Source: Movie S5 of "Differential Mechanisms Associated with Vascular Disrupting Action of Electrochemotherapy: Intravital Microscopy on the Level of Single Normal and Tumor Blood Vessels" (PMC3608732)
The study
The authors grow human HT-29 colorectal carcinoma in the dermis of SCID mice fitted with a dorsal skin window chamber. They image tumor vessels and the surrounding normal vessels in the living, anaesthetised animal, and test how they respond to electric pulses alone or combined with the drug bleomycin.

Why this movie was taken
It is the untreated control (no pulses, no bleomycin), the baseline for the treated mice. A 70-kDa fluorescein-labelled dextran (FD) was injected retro-orbitally; brightness in the grey-scale image reports where the dextran is, inside vessels or in the tissue. Single panel, fluorescence stereomicroscope, 20× magnification, giving a wide view of the tumor and the vessels around it; the tumor is not marked in the frames shown. The printed clock gives time after FD injection, from 1 to 60 min; at this magnification images were taken about every 10 min. Scale bar 2 mm.

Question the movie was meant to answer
Without treatment, how does the dextran fill the vessels around the tumor, and do its distribution and the look of the vessels change over the following hour?

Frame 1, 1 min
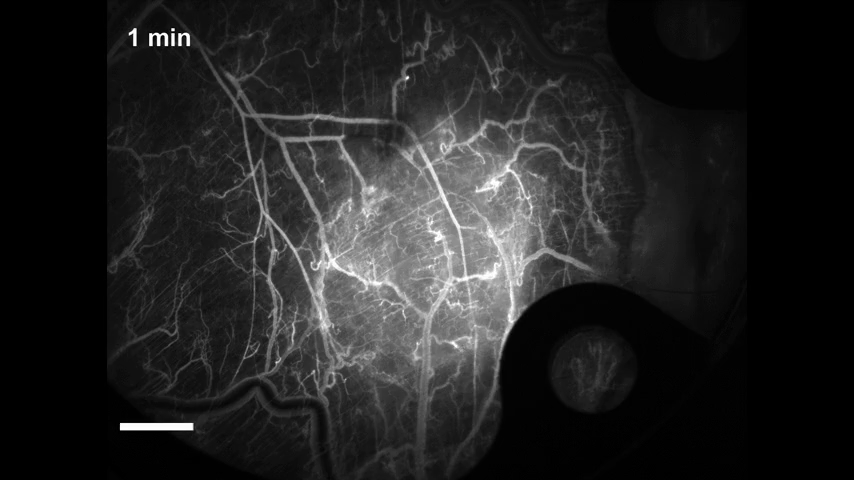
The skin's circulation is carrying dextran through a living vascular tree that supplies both normal dermis and, somewhere in this field, a human colorectal tumor. Arterioles bring blood in, capillaries exchange small solutes, and venules drain it. Endothelial junctions and the glycocalyx normally hold back most of a 70-kDa dextran, a molecule about as large as albumin, so signal within vessels reports perfusion and signal between them can report leakage. Tumor vessels in other models are often tortuous and leaky. This untreated animal tests how stable filling, calibre and retention are without pulses or bleomycin.

At 1 min the tracer is still on its way through: long trunks, their branches and many fine vessels are outlined, but the widest veins are not yet filled. The two broad, winding vessels at the edges of the field have dark cores. In one of them paler margins flank the core, probably labelled blood from small tributaries flowing along the wall without mixing with unlabelled blood in the middle. Of the two parallel horizontal trunks, the upper is labelled along its length, while the lower is dark on the side toward the central bed. An arteriole beside its vein would look like this, the vein still draining unlabelled blood.

Many of the thinnest vessels run in parallel, probably along fibres of the thin skin muscle. Shorter side branches twist, hook and swell into bright segments, and could be venules or tumor-associated vessels. The central tissue is hazy, which may mean early leakage, dense unresolved capillaries or uneven illumination; whether that haze grows relative to the vessels will help decide.

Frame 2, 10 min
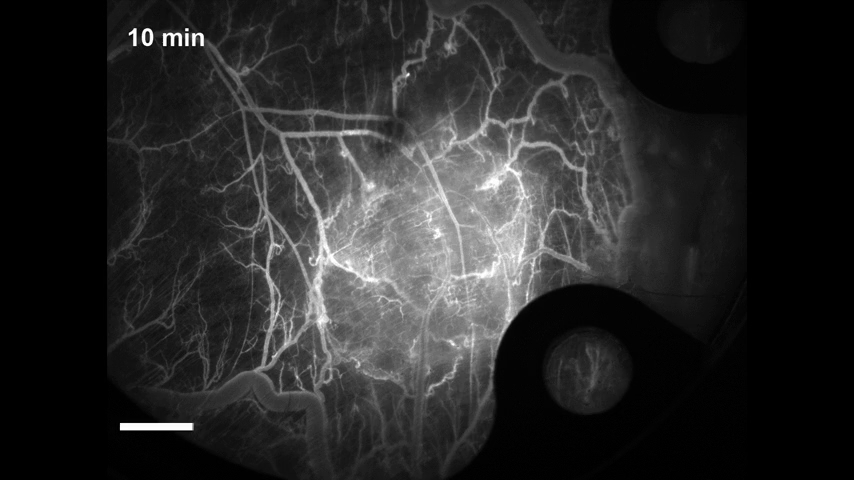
The venous side of the circulation has now filled. The two widest, winding vessels carry dextran across their full width, about 0.6 mm in the one where it can be followed best, along with more of the branches that join them. Great width, late filling and converging branches fit large collecting veins. The dark stretch of the lower horizontal trunk has filled too and is now its brightest part, as expected if it is a vein draining labelled blood from the central bed, with the upper trunk as its likely arteriole.

Labelled and unlabelled blood have evidently mixed, but the delay does not prove slow flow. In untreated normal skin filling was complete within 2 min (PMC3464392), and here nothing was recorded between 1 and 10 min. Some central vessels, including the oblique trunk and the trunk below the Y-shaped confluence, stand out less; the tissue has also shifted and the set of sharp fine vessels has changed, so a different focal plane probably contributes.

The tissue between vessels is slightly brighter in the central bed, by about 6%, but it has brightened at least as much in the surrounding skin. That fits general filling of unresolved capillaries better than selective leakage at this stage. I see no general narrowing or loss of perfusion.

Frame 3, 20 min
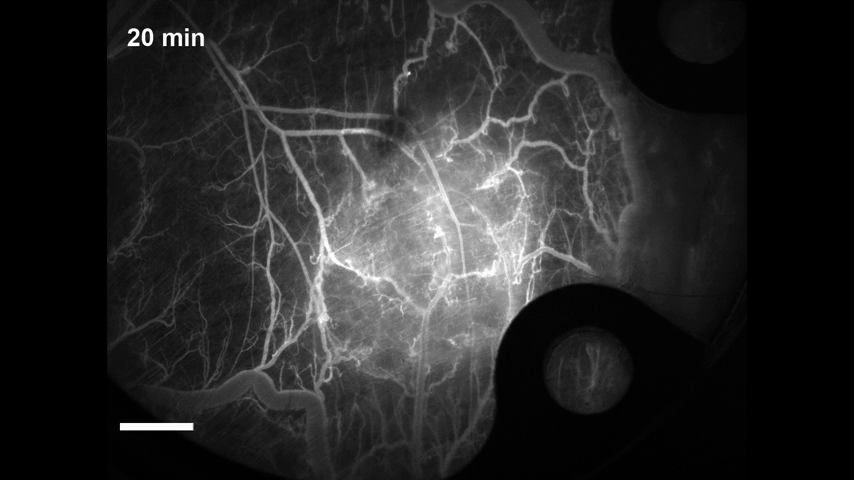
Dextran signal is starting to build up in one part of the tissue. The central patch around the twisted tuft and the oblique trunk brightens by about 9%, including the ground between its vessels, while the skin around it dims by about 5%. A change of focus would spread light locally without raising the patch's mean, and a change in illumination should not push neighbouring regions in opposite directions. Leakage from permeable vessels is therefore the best reading, and the patch is probably tumor, although the tumor is not marked. More labelled blood in dense capillaries could also contribute. In normal skin of other untreated mice, tissue fluorescence fell slightly instead (PMC3464392).

The vessels that join in the Y, and the trunk they share, carry a stronger dextran signal than at 10 min. The side arm and the branch descending from the bright tuft can both be followed to the junction, so this is probably a draining venule that never lost perfusion. Several small tortuous vessels beside it have faded or blurred. Vasomotion could shift flow between branches, but movement through the focal plane could produce the same exchange.

The collecting veins and long trunks keep their calibre and signal. The rise is confined to the central bed, so general barrier failure does not fit.

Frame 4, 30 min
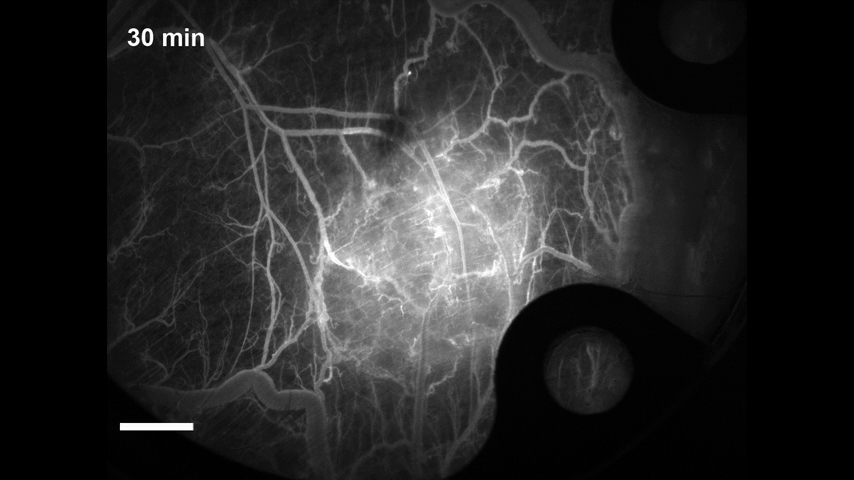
The central patch goes on accumulating dextran signal, and over a wider area than before. Its tissue brightens by another 8%, now across several millimetres of the bed, while the surrounding skin stays nearly level, within about 2%. The fine vessels inside it stand out no better, so the gain lies mostly between them. Continued escape through leaky vessels, with slow spread in the interstitium, fits this best; in another human colon carcinoma grown in SCID mouse chambers, albumin-sized proteins crossed tumor vessel walls measurably (PMC2363402).

The Y-shaped confluence changes only in part. Its shared trunk and the arm descending from the tuft are dimmer and merge into the brighter ground, so their strengthening at 20 min was partly transient. The side arm keeps its signal and width, and looks weaker mainly because the tissue around it is brighter. Some fine, twisted vessels beside the confluence have become sharper, so a small focus shift may contribute, and upstream vasomotion cannot be excluded.

The collecting veins and long trunks keep their calibre and dextran. No comparable brightening borders them, so the loss of retention appears confined to the central bed.

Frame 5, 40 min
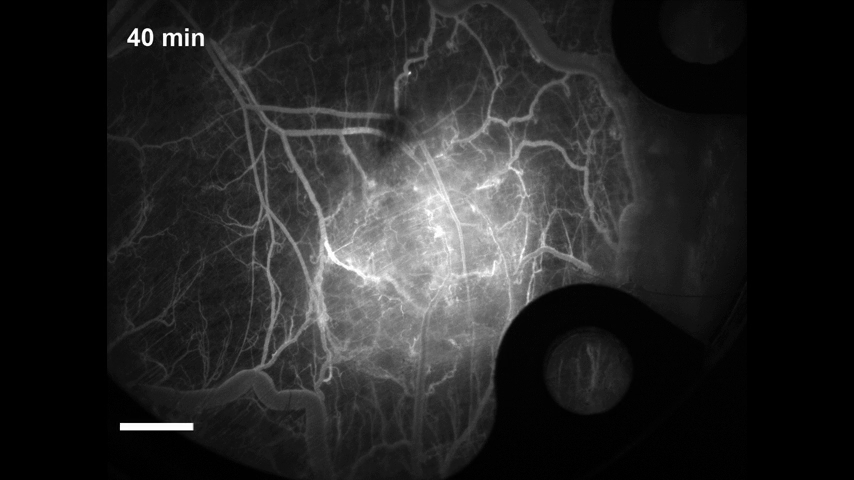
The circulation is slowly losing tracer while the central patch holds on to its own. Trunks, collecting veins and outlying skin all dim by about 5 to 10%, but the centre of the patch changes by less than 1%. Plasma dextran is probably being cleared by the rest of the body; a slightly lower illumination could add to the fall, but would not spare the patch. Tissue that keeps its brightness while blood loses it is behaving like a separate, extravascular store.

The vascular pattern itself is almost unchanged. The Y-shaped confluence keeps the form it had at 30 min: the side arm and its bright upstream segment have the same width and nearly the same signal, and the shared trunk is dimmer only in step with the other vessels. The fine twisted vessels in the bed blur slightly. I see no return toward the 20-min state, so this interval gives no evidence for a cycle of flow between branches, although images 10 min apart could miss one.

The long trunks and veins keep their calibre and no halo borders them, so their walls still appear to hold the tracer. Falling signal at constant width points to dilution or clearance, not constriction.

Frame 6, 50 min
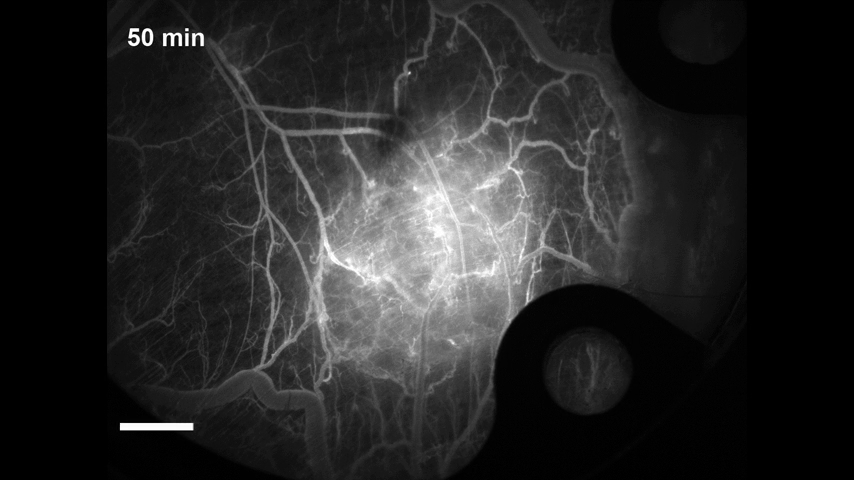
The central patch resumes its rise: its tissue brightens by about 5%, while the surrounding skin and its vessels stay within about 3% of their 40-min level. Tracer is probably still leaving permeable vessels faster than lymph or reabsorption removes it. The brightest ground lies around the tuft and beside the oblique trunk, which now stands out only weakly because the tissue has come close to its own brightness.

One local vessel differs. The bright segment feeding the side arm of the Y-shaped confluence, a single band at 40 min, now shows two slender strands side by side, with little change in overall width and only slightly less signal. These could be a venule beside its arteriole or the two edges of one vessel, and a small focus change would be enough to separate them, so I would not read a flow change from it. The side arm beyond is unchanged.

The collecting veins and long trunks keep their calibre and dextran, so circulation persists without general constriction. No halo spreads from them, and the accumulation remains confined to the central bed.

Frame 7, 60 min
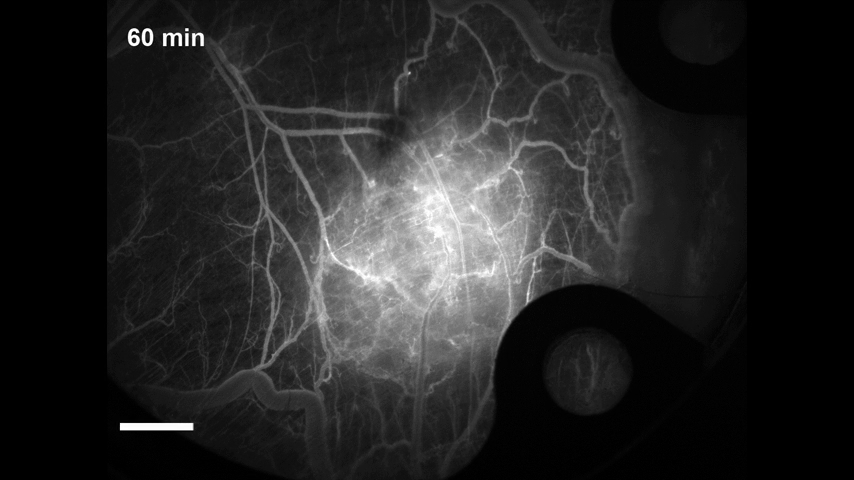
The central patch and the blood have drifted further apart. The patch's tissue gains about 2% more, while the surrounding skin and vessels lose 5 to 7%. Since 20 min the patch has brightened by about 14% and the skin outside has dimmed by about 14%. This is what slow escape through permeable vessels, together with clearance from plasma, would produce. The brightened area is compact, roughly 5 to 6 mm by 3 mm, and probably marks tumor, though nothing labels tumor cells. The shared trunk below the Y-shaped confluence now shows a channel slightly darker than the tissue beside it, perhaps a venule lumen poor in tracer or the gap between paired vessels.

The branch feeding the side arm changes clearly in this interval. Near its origin the two strands have given way to one slender bright line about half as wide, while the side arm beyond keeps its signal. The vessel may be narrowing, or a companion venule may be filling less. A fine side vessel at its origin has sharpened, so focus could contribute.

The long trunks and collecting veins keep their course and calibre, with no spreading halo. The untreated bed was filled by 10 min and then stayed perfused, with tracer building up in one central patch, but without general constriction or barrier failure.

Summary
The dermal circulation delivers dextran through arterioles and capillaries, collects it in veins, and over most of the field holds it behind endothelium. At 1 min the long trunks and many fine vessels carry tracer, while the two widest winding veins have dark cores and a stretch of the lower horizontal trunk still holds mainly unlabelled blood. By 10 min these have filled. From then to 60 min the trunks and collecting veins keep their course and calibre, while their signal falls slowly after 20 min as plasma dextran is probably cleared. One compact central patch does the opposite: between 20 and 60 min its tissue brightens by about 14% while the surrounding skin dims by about 14%. Slow leakage, probably within the tumor, explains this best. The Y-shaped confluence is stronger at 20 min, and its shared trunk dims at 30; its side arm then keeps its signal, and the branch feeding that arm narrows only at 60 min.

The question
The movie answers both parts, within its 10-min spacing. Trunks and fine vessels are labelled at 1 min, and the large veins by 10 min; the exact filling time falls between these images. Afterwards the look of the vessels is stable: the same trunks and veins appear at the same calibre from 20 to 60 min, without general constriction or loss of perfusion. In normal untreated skin of other mice, vessel diameters were likewise constant over 30 min, without leakage (PMC3464392). Dextran distribution does change. It rises in the central patch and falls elsewhere, which neither defocus nor a shift in overall brightness should produce. The closer view of tumor vessels in another control movie of this study also grows hazier between vessels over the hour. In the pulses-only movie, by contrast, large areas of tissue become so bright that vessels appear as dark silhouettes, so the untreated leakage is modest and local. The movie cannot prove that the patch is tumor, and ten-minute spacing would miss brief constrictions.

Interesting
First, in one collecting vein at 1 min a dark core runs between paler margins, inside an outline that later fills completely. Labelled blood from small tributaries may be streaming along the wall before it mixes. Confidence is moderate; video-rate imaging of a bolus, with red-cell tracking, would test it.

Second, the central patch keeps or gains signal in every interval after 10 min, including 30 to 40 min, when everything else dims. That is the behaviour of a tissue store fed by leaky vessels. Confidence is moderate to high for local accumulation, lower for its being tumor; a tumor-cell label, confocal stacks and a larger co-injected dextran would test it.

Third, the branch feeding the confluence goes from a broad band to two strands at 50 min and one thin line at 60. A vessel may be narrowing, or a companion venule filling less. Confidence is low; rapid z-stacks with smooth-muscle and endothelial labels would distinguish this from focus.

